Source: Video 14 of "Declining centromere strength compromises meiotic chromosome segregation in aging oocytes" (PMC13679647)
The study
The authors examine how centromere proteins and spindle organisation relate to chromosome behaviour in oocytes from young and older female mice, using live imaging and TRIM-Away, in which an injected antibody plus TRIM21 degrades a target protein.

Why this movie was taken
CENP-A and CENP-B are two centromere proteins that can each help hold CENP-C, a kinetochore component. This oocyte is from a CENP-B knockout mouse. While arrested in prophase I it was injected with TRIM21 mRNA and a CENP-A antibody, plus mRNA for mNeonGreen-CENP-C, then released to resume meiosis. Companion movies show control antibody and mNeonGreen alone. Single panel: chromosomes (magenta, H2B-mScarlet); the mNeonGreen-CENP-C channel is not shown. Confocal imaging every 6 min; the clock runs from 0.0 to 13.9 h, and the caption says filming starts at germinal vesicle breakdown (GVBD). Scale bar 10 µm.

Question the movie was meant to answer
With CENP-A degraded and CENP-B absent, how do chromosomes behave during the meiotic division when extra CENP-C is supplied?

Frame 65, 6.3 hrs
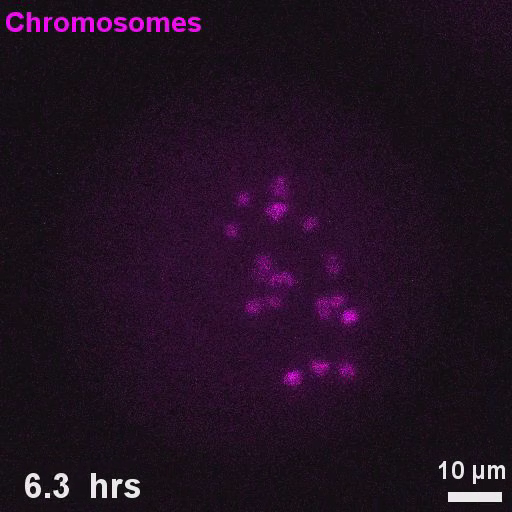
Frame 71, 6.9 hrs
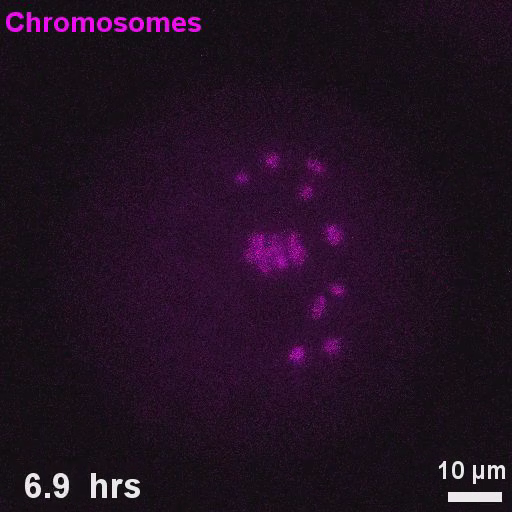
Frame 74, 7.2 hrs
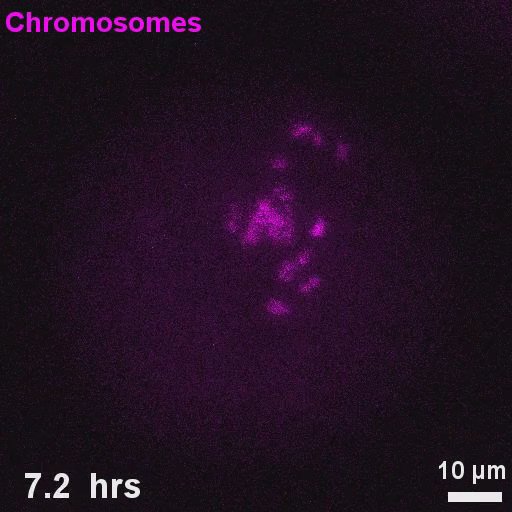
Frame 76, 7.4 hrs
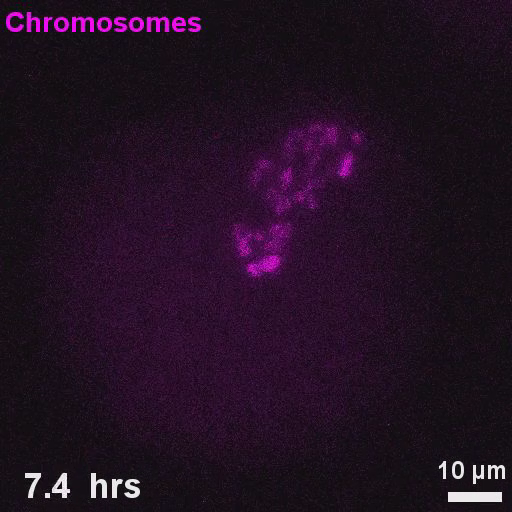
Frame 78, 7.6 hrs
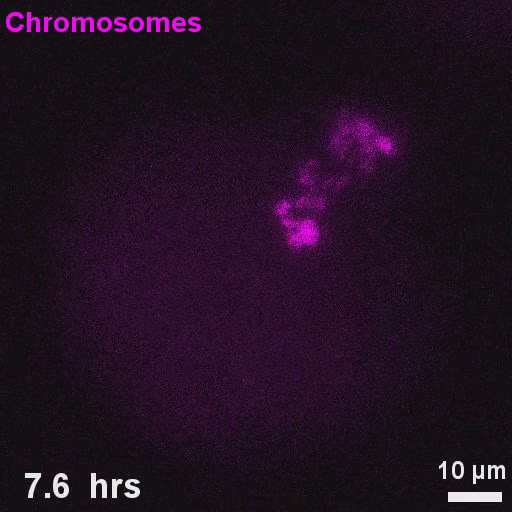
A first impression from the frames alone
Bivalents gather into a partial plate only about 30 minutes before the oocyte divides, despite some 6 hours of failed gathering. The bivalents are scattered at 6.3–6.5 h. From about 6.6 h roughly half converge into a compact group (frame 71) whose members lie side by side along the long axis, as bivalents under tension do. By frame 76 the group is gone and two chromosome sets are appearing. Earlier gatherings (4.2 h, 5.2 h) dispersed. The close timing suggests two readings. Late attachments may have weakened the checkpoint and allowed anaphase. Alternatively, the cell-cycle change leading to anaphase (rising Cdk1 early, then phosphatase activity and falling Aurora B/C activity) may itself have stabilised attachments and caused the gathering. The notes say the companion CENP-A-targeted oocyte without extra CENP-C also gathers just before anaphase, which makes chance less likely. If the second reading holds, weak kinetochores can align chromosomes when attachments are stabilised, so the defect would be partly one of stability.

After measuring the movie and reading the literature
Scattered egg chromosomes gather just before dividing
In five of five mouse eggs filmed after removal of the centromere protein CENP-A, the scattered chromosomes were at their most tightly gathered in the half hour before the egg divided, but only two of the five showed an abrupt late change from a steady scattered state, and the cause was not tested.

The cause of this event cannot be decided from these movies: none carries a cyclin B1, securin or attachment reporter, and nothing blocks APC/C. What follows is timing and geometry.

The event is real. In this CENP-A-depleted, CENP-B-null oocyte given extra CENP-C, bivalents stay scattered for hours. About half the chromosome signal then draws into a plate-like core at frames 70-71, which splits at frames 74-76. Signal within a 9 um disc rises from 0.25 to 0.44-0.51, the highest window after frame 25. The rest stay out: overall spread hardly changes, and about 8-9 blobs remain outside.

Across the five depleted oocytes opened, compaction is highest in the last half hour before anaphase in 5 of 5. Plate-like geometry is supported in 4 of 5; in v9 the cluster is oblique to the later division axis. An abrupt rise from a flat baseline is clean in only 2 of 5, v14 and v6. The others ramp or dip and recover, step times range from 24 to 132 min before anaphase, and v6 divides earliest yet gathers later than two oocytes that divide after it. So "30 minutes before" describes this oocyte and v6, not the group, and locking to anaphase is not established. The single control opened has gathered by about 3-5 h and holds its plate.

In both movies with visible microtubules, spread along the spindle falls from 0.28 to about 0.12 of its length without matching shortening, so this is congression. Only v6 also narrows.

I favour a pre-anaphase change that helps weak attachments hold, at about 45%. Slow maturation with time is a serious rival (about 30%). Late attachment satisfying the checkpoint is less likely (about 17%): polar chromosomes remain at anaphase, and the source reports accelerated meiosis I and infers impaired checkpoint signalling.

The nearest known result is that in normal mouse oocytes cyclin B1 destruction starts about 3 h before anaphase and full congression often comes only 1 h before (PMC6416240). The same paper found that early CDK1 loss worsens dispersion. What remains new is a description: late, incomplete gathering in CENP-A-depleted oocytes.

The source plots scatter from GVBD with a box around all chromosomes, and scores misalignment only in the final frame. Its Fig 5a is aligned to anaphase but could not be opened, so it may already show this.

Next test: replot the paper's existing oocytes aligned to anaphase and to GVBD, then add a cyclin B1 reporter and an APC/C block.

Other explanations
1. Slow maturation of attachments with time, not specifically tied to anaphase, about 30%. For: v13 ramps, v4 and v9 rise gradually after an early minimum, and a steadily rising trace would also make the last window rank first. Against: v14 and v6 are flat, then rise within 24-30 min of anaphase. Needs many oocytes aligned both to GVBD and to anaphase; cannot be run on five.

2. Late attachments silence the checkpoint and so permit anaphase, about 17%. For: the same timing would result. Against: polar chromosomes remain at anaphase in the main movie; the paper finds a shortened GVBD-to-anaphase interval and infers impaired checkpoint signalling; in normal oocytes APC/C acts on cyclin B1 about 3 h before anaphase. That timing was not measured in this genotype, so the rival is not excluded.

3. Spindle narrowing or shortening crowds the chromosomes, about 5% as sole cause. Against: in v6 axial spread falls from 0.28 to 0.20 by frame 54 while width is still 20-21 um; in v4 width hardly changes. The main movie shows no microtubules, so this is untested there.

4. Projection overlap or chance, about 3%. Against: 5 of 5 movies, and the main core splits. Raw stacks are needed to close it.

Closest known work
Nearest opened: PMC6416240, Dev Cell 2019. Same: mouse oocyte meiosis I; cyclin B1 destruction begins about 3 h before anaphase, before alignment is complete; chromosomes often fully congress only 1 h before anaphase with more than 50% of cyclin B1 gone; dispersion along the spindle falls between 5.5 h and 15 min before anaphase; CDK1 loss coincides with stable end-on attachments. Different: normal kinetochores, and cyclin B1 is what is perturbed. Its early CDK1 loss worsened dispersion, which speaks against simply equating falling CDK1 with alignment.

What is left as new: late, incomplete gathering in CENP-A-depleted oocytes (5 of 5 most compact last; 2 of 5 abrupt). That is a description in a new genotype, not a new mechanism.

PMC13336412 (opened by keyword): MIS12-deleted mouse oocytes fail to congress; no late gathering in the passages returned.

Openings only, not opened: PMC5342138 (Spc24), PMC4614028 (Zwint-1), PMC7363986 (unstable meiosis I attachments). PMC13679647 is the source.

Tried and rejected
- Repeated frames: frame 3 nearly repeats frame 2 in all six movies; the last frame repeats in v4 and v11.
- Positive control: the compactness measure reads v11's plate (disc 0.6-0.67, one blob), so it detects real plates. v11 was not ranked by the last-window test.
- Largest-blob measure alone: inflated by touching neighbours.
- Slope before the last 10 frames as a test of abruptness: rejected on review, because U-shaped traces (v4, v9) also give zero.
- Step-anaphase correlation as evidence of locking: rejected on review (n = 5, constrained, driven largely by v4).
- Spindle mask failed before about frame 44 in v4 and v6 (88.8 um lengths); those frames ignored.
- Step fitting is unreliable where the change is gradual (v13, v9).
- Searches 33 and 34 returned no paper on late gathering with weak kinetochores; titles and abstracts only, so not proof of absence.

